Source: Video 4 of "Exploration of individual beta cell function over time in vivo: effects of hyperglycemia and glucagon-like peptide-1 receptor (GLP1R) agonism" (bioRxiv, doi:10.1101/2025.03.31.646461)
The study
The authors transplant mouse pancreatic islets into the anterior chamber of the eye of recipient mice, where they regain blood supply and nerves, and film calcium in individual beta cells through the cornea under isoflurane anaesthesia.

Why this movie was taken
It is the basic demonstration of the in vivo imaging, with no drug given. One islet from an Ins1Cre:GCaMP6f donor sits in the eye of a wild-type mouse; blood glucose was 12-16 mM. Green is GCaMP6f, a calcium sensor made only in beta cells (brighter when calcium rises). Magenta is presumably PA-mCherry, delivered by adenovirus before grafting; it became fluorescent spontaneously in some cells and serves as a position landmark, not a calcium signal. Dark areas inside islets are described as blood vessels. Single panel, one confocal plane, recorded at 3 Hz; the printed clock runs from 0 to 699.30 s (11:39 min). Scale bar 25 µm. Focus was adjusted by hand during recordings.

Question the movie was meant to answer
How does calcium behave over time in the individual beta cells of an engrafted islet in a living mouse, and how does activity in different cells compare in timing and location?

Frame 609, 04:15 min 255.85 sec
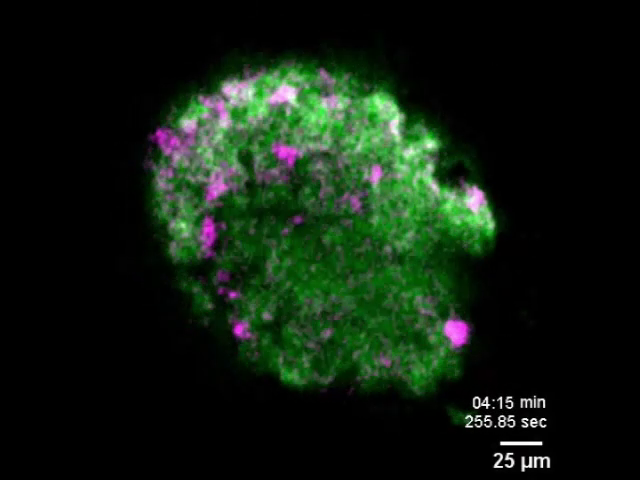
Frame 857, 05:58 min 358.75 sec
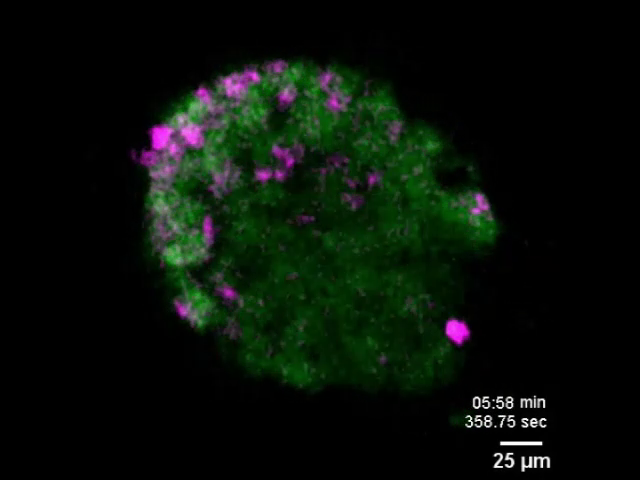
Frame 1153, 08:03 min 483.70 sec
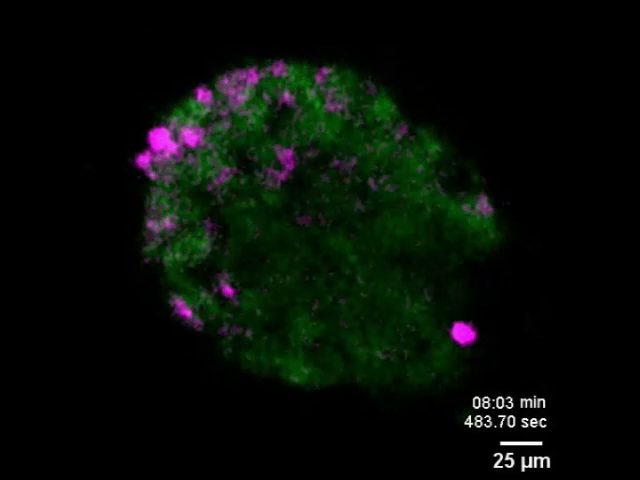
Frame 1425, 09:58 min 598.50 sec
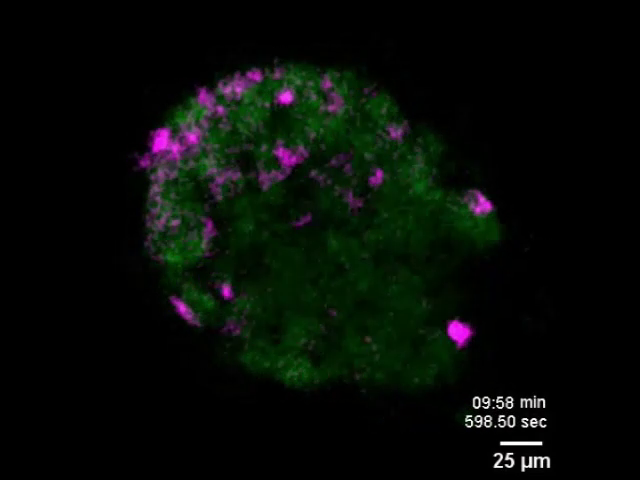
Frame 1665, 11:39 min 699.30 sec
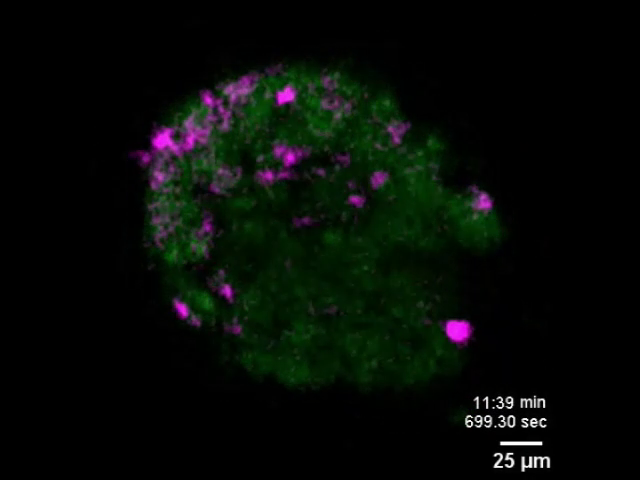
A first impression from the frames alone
The lower-edge patch that temporarily led the waves also stayed raised late, suggesting a longer active phase or a raised baseline. Seen in frames: the earlier notes place this patch active first at 515.20, 535.50 and 551.60 s. In the contact sheets it is still brighter than the neighbouring lower islet at 519.05 s, in the fading phase at 558.95 s and 577.85 s, and faintly at 598.50 s, when the rest is quiet. From 551.60 to 558.95 s is over 7 s, against about 3-4 s reported for other regions. Established: in coupled islets, cells with less KATP or calcium-activated potassium current tend to start early and stop late. Inference: a local, temporary rise in excitability or in resting calcium, not just a change in route, may have made this patch the leader. The patch also lingers at 438.20 s, before it was leading, so late recovery may come before leadership. A dim in-between spell during 551-559 s cannot be excluded from the sheets.

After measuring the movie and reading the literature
Islet patch fires alone before three calcium waves
Before 3 of 45 calcium waves in one transplanted islet, a patch at its edge fired on its own one to three and a half seconds early, and its resting signal was slightly raised for about 90 seconds, but it stopped when its neighbours did.

The claim was that a lower-edge patch, thought to lead the waves around 515-590 s, also stayed active late. It did not. The patch fell with its neighbours: median half-fall differed by 0.1 s or less and the normalised tails overlap. One wave that first seemed to end 8 s late had merely caught the next pulse; recut, both halves fall together. Two later waves ended 0.4 and 1.3 s late, too little and too inconsistent to support the claim. The glow at 558.95 s is an ordinary tail, and at 598.5 s the patch is near rest.

What is real is at the front. Before 3 of 45 waves the patch roughly doubled by itself, at 512.75, 535.5 and 549 s, while the tissue around it stayed at rest. It led that tissue by 4.7, 2.2 and 2.0 s; no other wave led by a second. None of 399 copies of its outline placed elsewhere in the islet fired alone as often. So the active phase was indeed longer, 5-6 s instead of 3-4 s, but because it began early.

Was it the leader? For the first of the three waves, no, in this plane: when the usual south-east corner lit, the rim between was still dark. For the other two, gap and corner lit in the same sampled frame, so the question is open.

The raised baseline is partly supported. The patch's resting signal relative to its ring went from 1.18 to about 1.35-1.38 and back, confined to the patch. Its absolute rise is 5-10%; it is strongest at the outer rim, so slight tilt remains possible. It was not there before the first pulse and outlasted the last, so it does not explain them. Nor does a slower rhythm: only 2 of 7 waves after long pauses had such pulses.

A temporarily more excitable, weakly coupled patch is a reasonable guess, but no mechanism can be tested here, and the case is one patch in one islet. The authors' text does not mention it. Their raster has a few unlabelled rows brightening around 9-10 min, and their map shows weaker connectivity near this edge. Local, non-spreading events in eye-grafted islets are already described (PMC8397709), and leader regions are known to move (PMC11820133). What is left as new is one patch repeating a solo pulse before three consecutive waves and then ending on time: a well-measured example of a known kind.

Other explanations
1. Late ending or extended burst: against, half-fall and decay match the ring; waves 38-39 end 0.4 and 1.3 s late, at most a minor effect. 0.05.
2. Focus shift faking the pulses: against, landmark level is normal at 512.75, 535.50 and 549.15 s (143, 144, 148 at the corner) and only the patch brightens. For: plane did jump at 548.10 and 550.55 s (left landmarks drop to about 20), so the shape of the third pulse is less certain. 0.03.
3. Plane or tilt drift causing the resting rise and bigger peaks: against, image-component correction leaves +0.14 (residual SD 0.055), bright landmarks change little. For: strongest at the outer rim; those components explain 61% of the ratio outside the window. 0.35 for the rise.
4. The patch triggers the waves directly or out of plane: against for wave 34 in this plane (dark gap); unresolved for 35 and 36. 0.25.
5. Incomplete recovery between waves: against, patch at 34-40 just before each pulse. 0.05.

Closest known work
Nearest: PMC8397709 (opened at passages): same eye-graft method, at about 12.5 mM glucose; already defines local 'oscillations' that do not advance and 'partial' waves. Left as new: the same patch doing this before three consecutive full waves, then joining on time.
PMC11820133 (opened at passages): peripheral leaders change identity; 57% of 25 islets show substantial wave-axis change. Differs: 3D light-sheet imaging, wave axis, not solo pulses.
PMC5743929 (opened at passages): in slices and models, activity can stay in small subgroups; regions of raised excitability trigger waves; says localised events in vivo cannot be excluded.
PMC3554663 (opened at passages): in slices, local rises do not spread until most cells are metabolically active.

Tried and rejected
Late-ending test: negative. Slow-rhythm idea: weak, 2 of 7 slow-interval waves. Resting rise as cause of pulses: timing does not fit. First square-window scan: not a valid null, because its ring overlapped the patch and it did not rank the patch; one other window at the edge (x426, y128) scored 10 and was not examined. Replaced by the outline-copy test, which does find the patch. General event detector: mixed with focus jumps and wave fronts, not used for counts. The 438 s 'lingering': half-fall -0.2 s vs ring, not distinct. One registration script failed; two large false shifts at about 16 and 109 s lie outside the window.

